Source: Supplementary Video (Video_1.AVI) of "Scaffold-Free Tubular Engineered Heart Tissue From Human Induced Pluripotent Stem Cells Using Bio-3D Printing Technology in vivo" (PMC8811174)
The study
The authors make round organoids of 30,000 human cells (50% cardiomyocytes derived from induced pluripotent stem cells, 25% umbilical vein endothelial cells, 25% dermal fibroblasts). A bio-3D printer skewers them on a 9 x 9 needle array in a tubular design, 10 layers, without scaffold material. After 7 days in a bioreactor the tubes are removed, cut open and wrapped around the abdominal aorta and inferior vena cava of immunodeficient NOG mice.

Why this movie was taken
It shows a printed tube before transplantation, after removal from the needle array and cutting open. Single panel, ordinary camera view on a dark background, with a ruler along the bottom; its divisions are not labelled (probably millimetres, unsure). No marker or meaning of the pale green colour is stated. No electrical stimulation is described for this movie. Frame interval and duration are not given; about half the frames are duplicates. Whether the cutting itself is shown is unsure.

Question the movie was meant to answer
Does the tissue show any movement of its own after removal from the needles and cutting open, and if so, what kind and where?

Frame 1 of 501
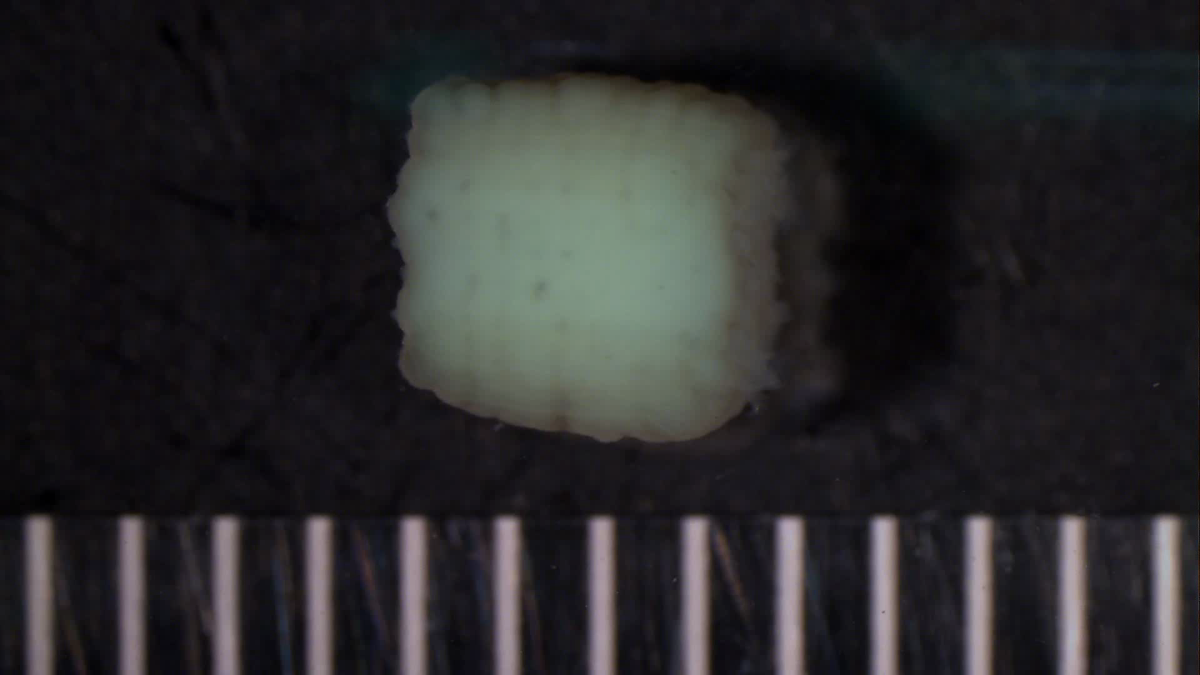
This is a small piece of human engineered heart muscle, built from organoids that fused with one another instead of being held by a scaffold. Cardiomyocytes are its motor: in such cells, an action potential admits calcium, which triggers further release from internal stores and lets myosin pull on actin. iPSC-derived cardiomyocytes are immature and often fire without a pacemaker, and gap junctions can spread that excitation from cell to cell. Fibroblasts probably supply the matrix that binds the organoids and transmits force, while endothelial cells may form vessel-like networks; neither is distinguishable here.

The test is whether the tissue still beats by itself after losing its needles and being cut open, and whether it contracts as one sheet or in separate patches.

The organoids have merged into one coherent, opaque body about four ruler divisions across (roughly 4 mm if these are millimetres). Its scalloped margin and faint regular grooves still record the printed units, so fusion is mechanically continuous but the surface has not fully smoothed. Small dark pits may be residual gaps or needle marks. A dimmer layer beyond one ragged edge is probably another part of the wall, perhaps near the cut. One frame cannot reveal beating, so this is only the reference shape.

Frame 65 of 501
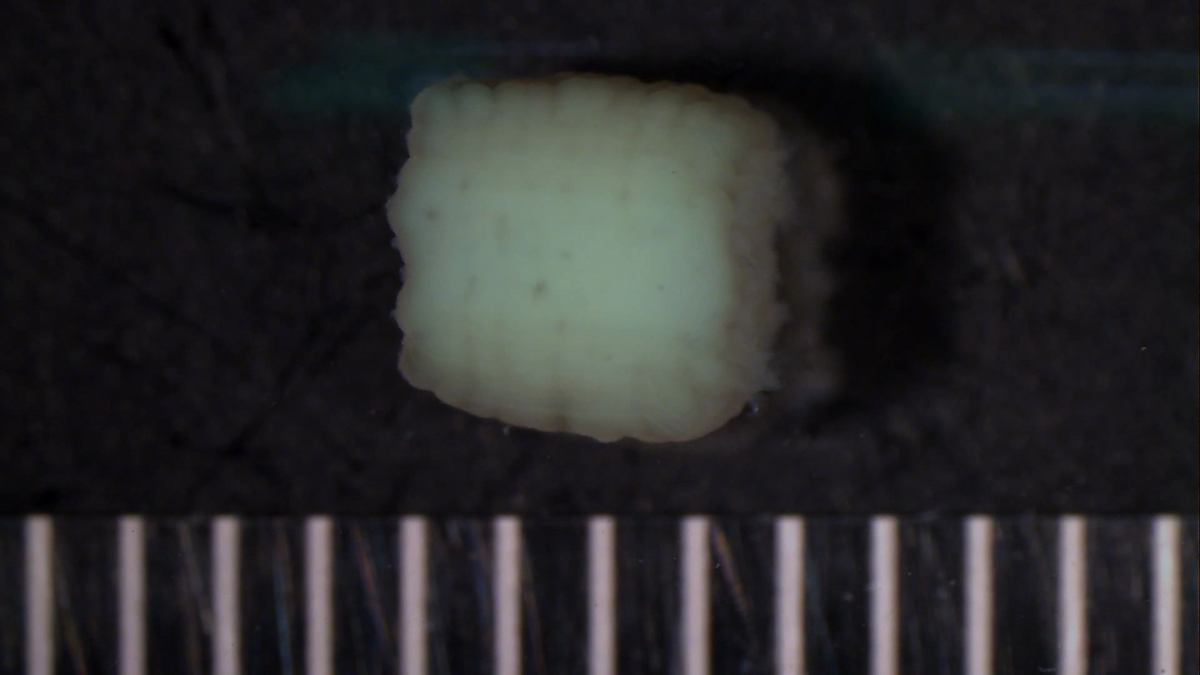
The engineered muscle is already beating by itself, with three complete beats before this frame. In each, the two scalloped edges (facing the ruler and facing away from it) draw toward each other by about 0.09 ruler division, or 2% of the width, and then move apart again. The ruler stays still, and no stimulation is described.

The narrowing takes six or seven frames and the widening about ten. Muscle usually pulls faster than it lets go; in a human engineered cardiac tissue the steepest rise of force was over twice as steep as its fall (PMC10988518). The narrowing is therefore probably the contraction, with cardiomyocytes pulling across the width, and the widening is relaxation helped by elastic recoil.

The tissue hardly shortens in the other direction, by less than half a percent, so the pull acts mainly across the width. The stroke is small, probably because half the seeded cells are not muscle and the fused matrix resists. Frames 1 and 65 both fall in a narrow phase, so comparing only those two would suggest a still tissue.

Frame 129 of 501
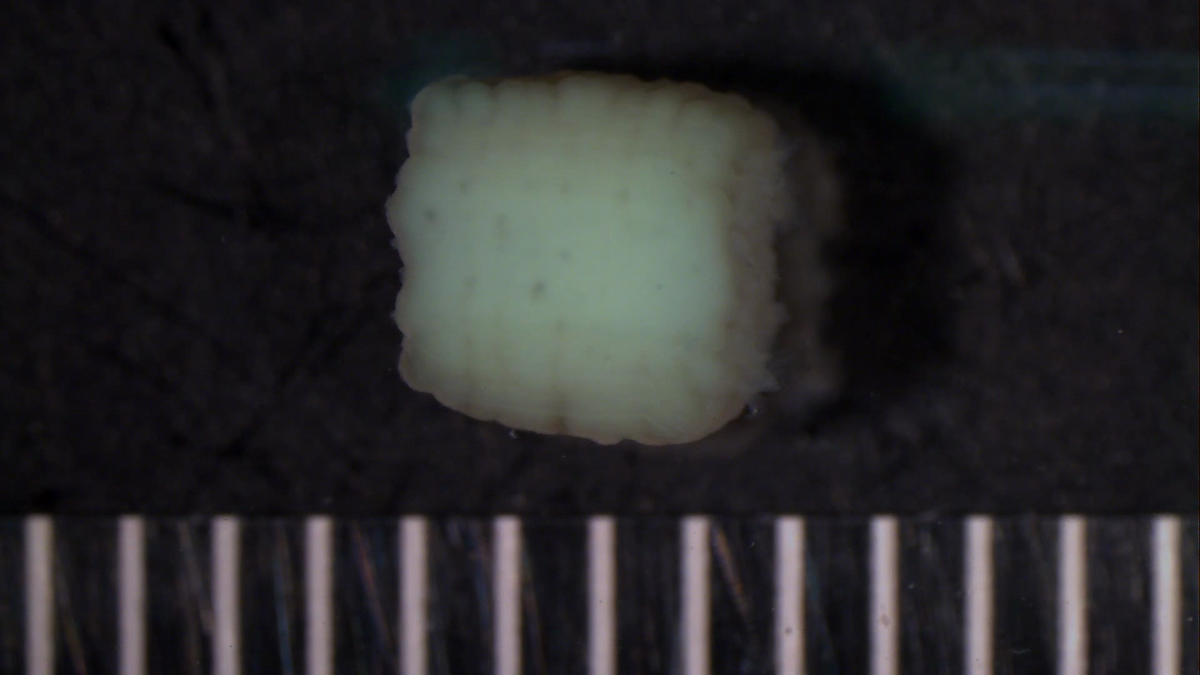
The engineered muscle keeps a steady rhythm, with four more narrowings at intervals of 16 to 17 frames and nearly equal depth. So regular a cycle fits cardiomyocytes paced from one source, or groups of pacing cells held in step, better than patches firing independently.

The narrowing is nearly simultaneous along the tissue: sections from the smooth end to the ragged end reach it within about one frame of each other. Contraction is thus shared across the fused organoids. Electrical coupling through gap junctions is the likely reason, although a stiff wall could also drag weak regions along; this movie reports movement, not voltage or calcium.

The pits on the face also shuttle along the ruler by two or three hundredths of a division in the same rhythm, so each beat nudges the whole piece a little. A loose speck beside the lower margin drifts slowly, but steady flow cannot draw two opposite edges together and let them part again. After each beat the width recovers, so no lasting retraction is building up.

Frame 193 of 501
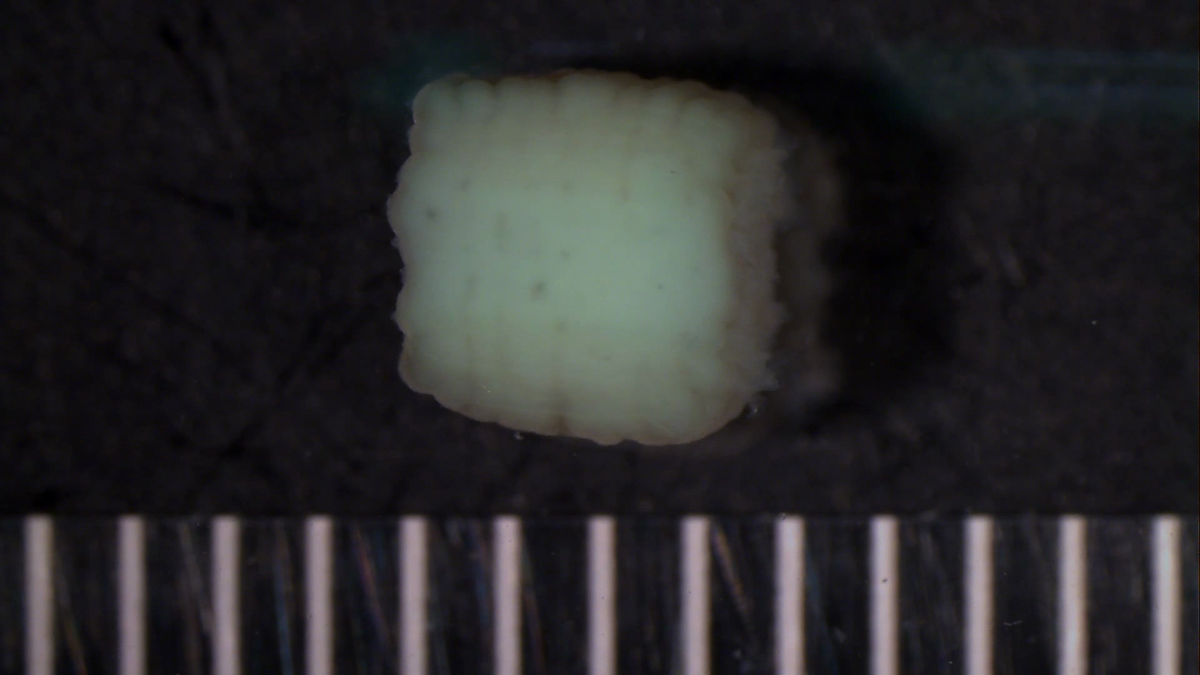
The engineered muscle completes another four beats, unchanged in pace and depth, and is caught here at its widest, just before the next contraction. Cardiomyocytes must be both activating and relaxing in every cycle, since the width returns to the same value each time.

The two scalloped edges move inward together, within about a frame of each other, so this is a real change of shape and not a rigid piece rocking in the liquid. The stroke is deepest near the smooth end, at about 2.5% of the width, and falls to about 1.6% near the ragged end. The muscle may be weaker or less well fused there, or that end may simply be held by surrounding tissue, tilted or partly out of focus.

There is hardly any pause between the end of one widening and the start of the next narrowing. The tissue is therefore nearly always contracting or relaxing, and relaxation may not be fully complete before the next beat begins.

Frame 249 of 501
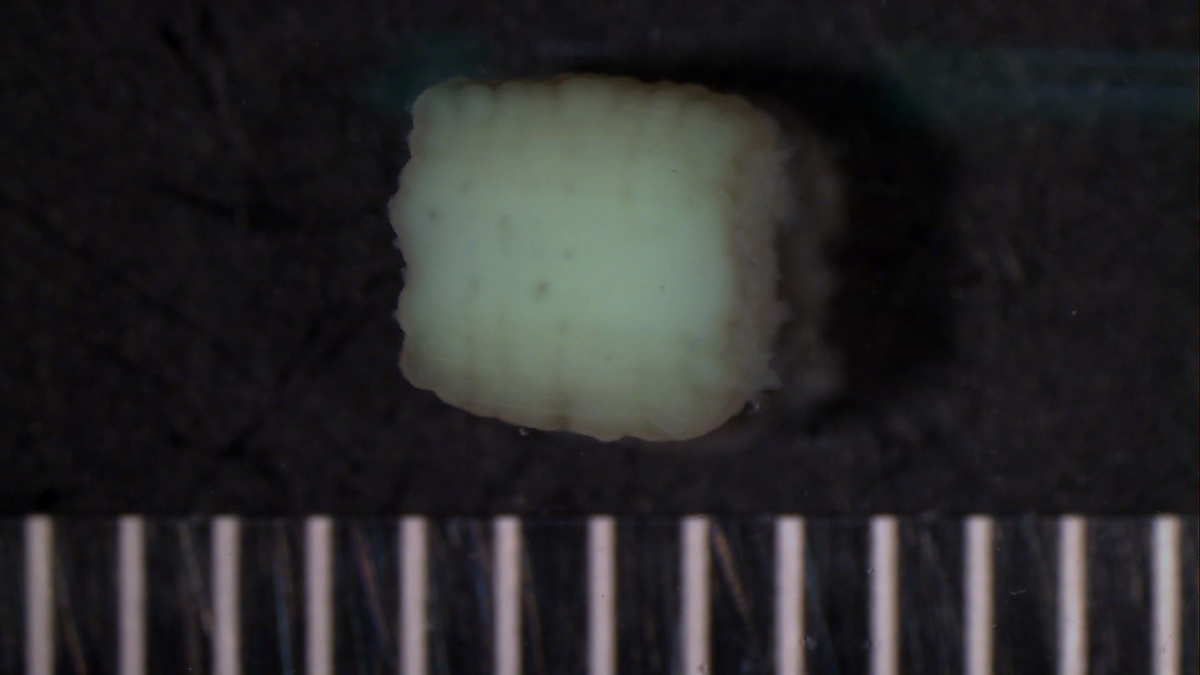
The engineered muscle is at the peak of another beat: its two scalloped edges lie about 2% closer together than in the relaxed state. This is the fourth narrowing since frame 193. It has the same depth and the same spacing of 16 to 17 frames as the earlier ones, so the beat shows no fading or slowing so far.

Both edges move inward along the whole length, as expected if cardiomyocytes are pulling across a fused, coupled wall. The slight shift of the face along the ruler returns with each beat, so it is probably a by-product of the contraction. A loose speck keeps creeping in one direction, which separates slow liquid drift from the repeated stroke of the muscle.

The tissue therefore moves on its own, as one broad contraction and not as twitching patches. The rate can be given only per frame: one beat in about 16.4 frames.

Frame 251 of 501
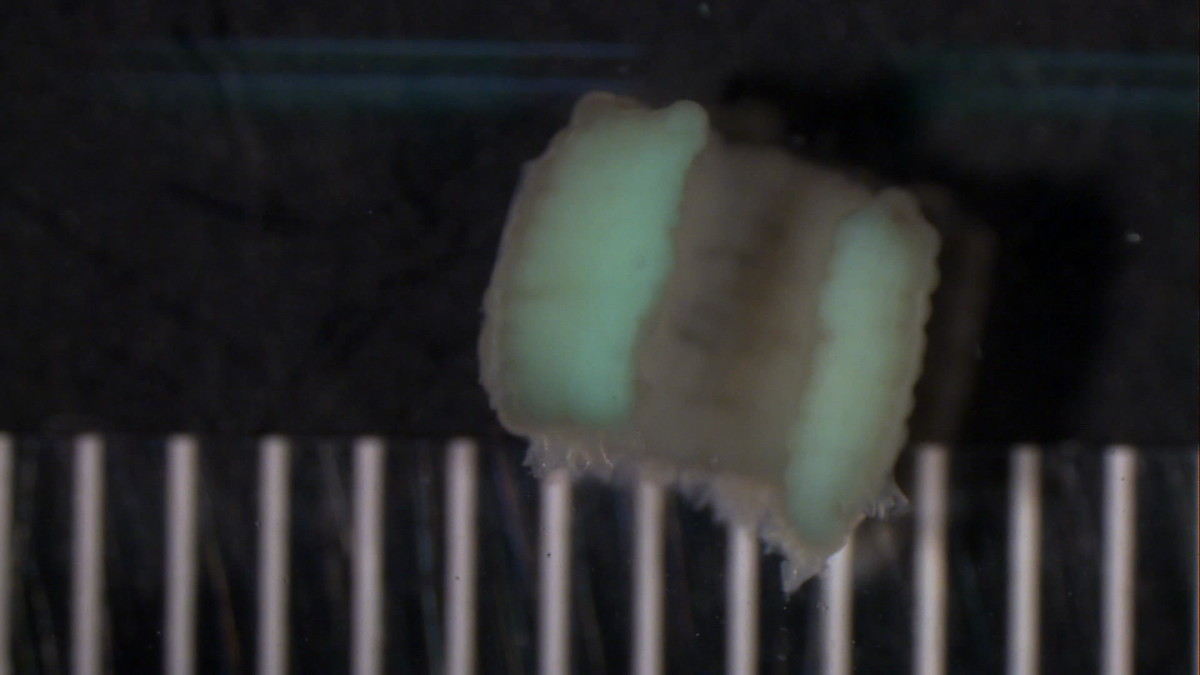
The tissue is now an opened tube. Its wall still curves like a gutter around an exposed lumen, with two lengthwise lips just under two ruler divisions apart. The change comes in a single frame step and the ruler jumps too, so this is a new shot: the cutting was not filmed, and the new position is not contraction.

At this moment the lips neither lie flat nor close up, so the fused organoids and their matrix probably hold some of the printed curvature. In arteries, a cut wall springs open because of stored stress; that may contribute here, but handling could also have spread it. The fringed end resembles the ragged edge seen before, so that end probably predates the cut and is not its product.

The face that beat in the previous shot was probably the outside of the tube, possibly uncut, and the edges that narrowed were its rounded sides. One frame cannot show which phase of a beat this is, so beating in the opened wall must be judged afresh from here.

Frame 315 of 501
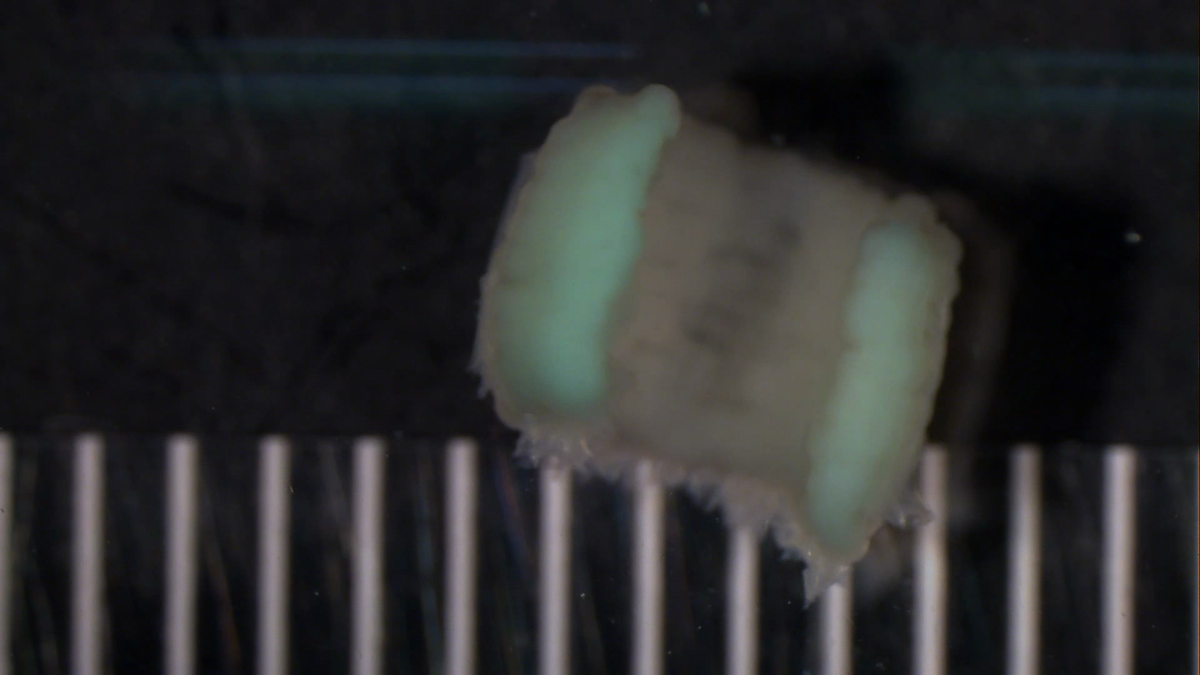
The opened heart muscle is now clearly beating: its two lengthwise lips swing apart four times and close three times, with the gap ranging from about 1.9 to 2.8 ruler divisions. The lips move in opposite directions while the ruler and a nearby speck stay still, so rocking or flow cannot explain it. With no stimulation described, the cardiomyocytes are probably pacing themselves.

The lips open in about seven frames and close more slowly, in about eleven. Since cardiac muscle usually pulls faster than it relaxes, opening is probably the contraction and closing the recoil. That fits similar printed tubes, where troponin T lay at the outer surface and endothelial cells inside (PMC6296519, PMC7265390): a shortening outer layer would bend a cut wall outward. No marker here shows the layering, so this remains an inference. An intact ring with the same muscle would instead narrow, as the previous shot did.

Both lips move along nearly their whole length, so the contraction is broad. Frame 251 caught the closed, probably relaxed, phase; here the lips have just passed their widest.

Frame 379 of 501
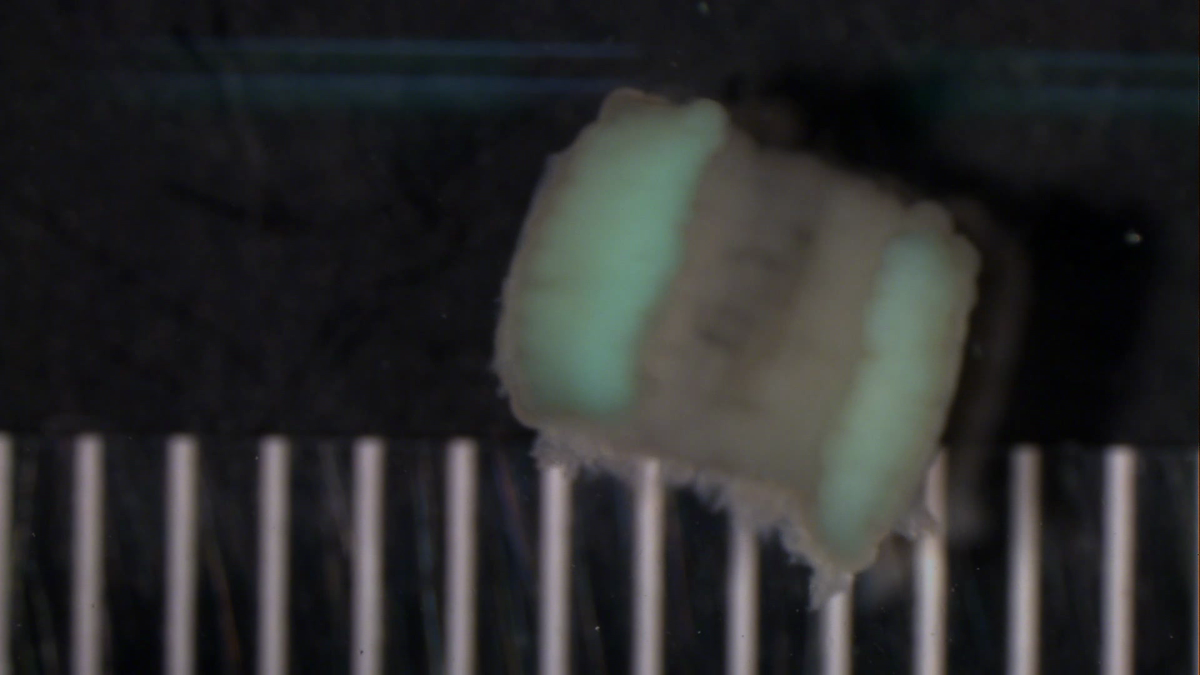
The opened heart muscle keeps beating, with closures and openings about every 18 frames; the lips are now well into the fourth opening of this stretch. Each cycle returns to nearly the same closed and open positions, so the cardiomyocytes still contract and relax fully enough to repeat the stroke.

The broader lip moves farther than the opposite one, by about 0.6 ruler division against a quarter. Uneven muscle strength could explain this, but so could wall thickness, viewing angle or contact with the dish. The narrower lip starts and finishes its opening earlier, by about two frames. Excitation may reach that side first and spread around the wall, or the broader lip may simply respond more slowly; calcium imaging would be needed to tell.

In every beat the two outer sides also move apart and back, widening the whole piece by about 0.4 division, so the wall is truly bending. On top of this, the pits in the lumen floor creep one way by about 0.03 division per beat. The piece therefore shifts slowly over its support, perhaps driven by its own lopsided stroke.

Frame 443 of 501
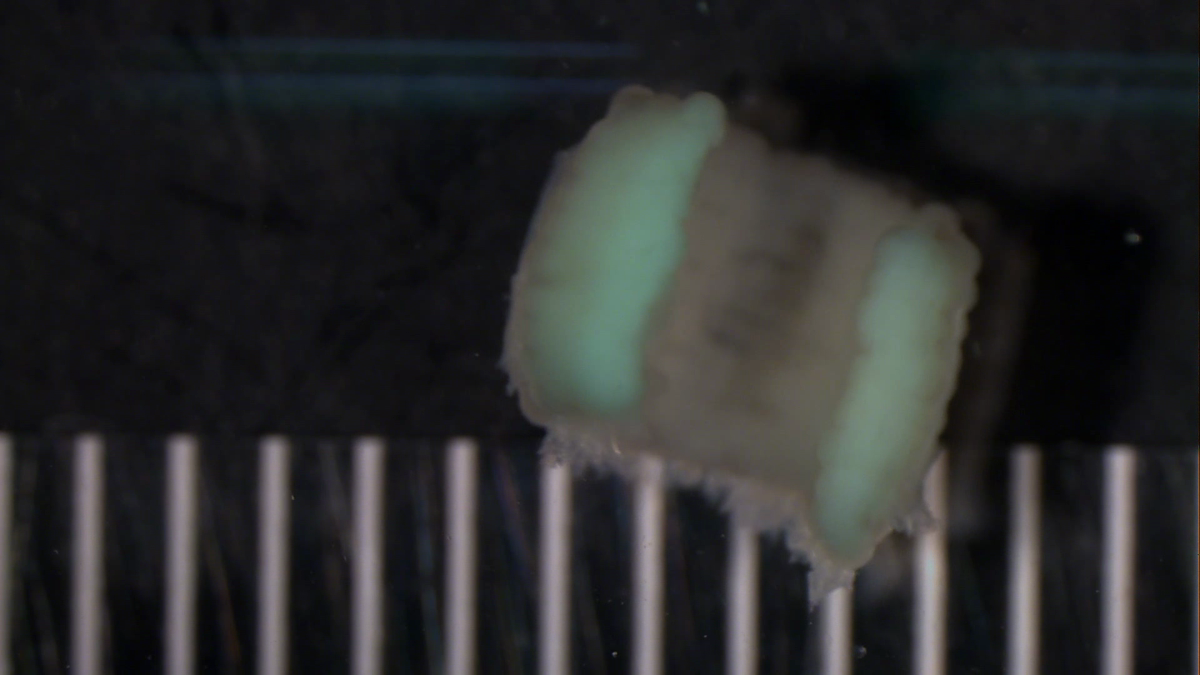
The opened heart muscle keeps beating without fading. The lips reach their widest four times, at intervals of 17 to 18 frames, close fully three times between them, and are now partway through the next closure. The gap still runs between about 1.95 and 2.8 ruler divisions, so neither the pull nor the recoil has visibly weakened.

In each opening both outer sides move outward, and in each closure both move back. The whole piece widens and narrows by about 0.4 division, which rolling alone would not do, so the wall is actively bending. The stroke stays lopsided, with the broader lip moving about twice as far and reaching its widest about three frames after the opposite one.

The pits in the lumen floor do not swing with the beat; they only keep creeping one way, by about a tenth of a division here. Most visible bending therefore occurs in the side walls while the base probably rests on the dish. Along each lip, timing differs by less than about one frame, so no wave travelling lengthwise is established. The motion is nearly unloaded, so it does not reveal how much force the wall could exert on a vessel.

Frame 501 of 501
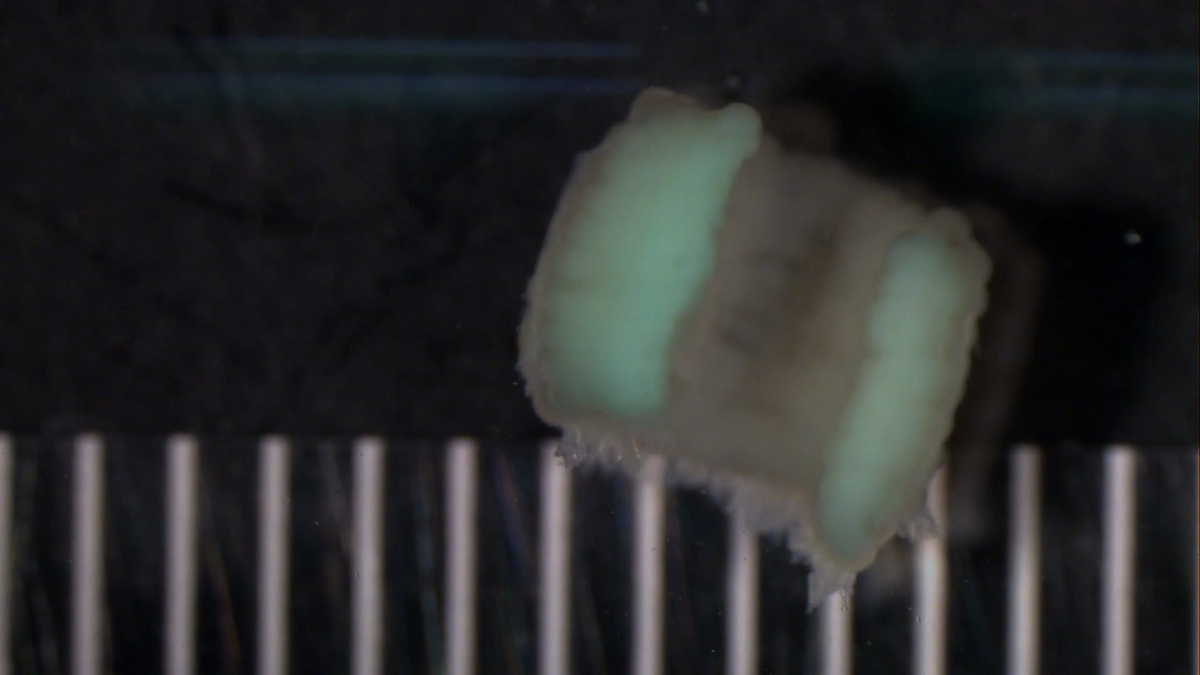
The opened heart muscle is still beating as the movie ends: the lips open wide three more times and close after each. They finish near the closed position, about two ruler divisions apart. The closures all reach nearly the same gap as earlier ones, so the wall keeps recovering its shape; if closing is relaxation, there is no sign of contracture.

Opening remains the faster stroke, as expected if it is the active one, and beats still come about every 18 frames. There is hardly any rest between them, so relaxation may be cut short by the next contraction.

As the broader lip closes, it moves by about 0.6 division and shows more of its face, as expected if the wall curls back over the lumen. The opposite lip moves less, but its ragged tip swings too, by about a tenth of a division, so it is not pinned to the dish. The stroke there may be limited by partial contact, wall thickness or weaker muscle.

The opened tissue therefore moves on its own, probably as one coupled wall. Its rhythm is regular in frames; a known frame rate would give the rate, and calcium signals would show conduction.

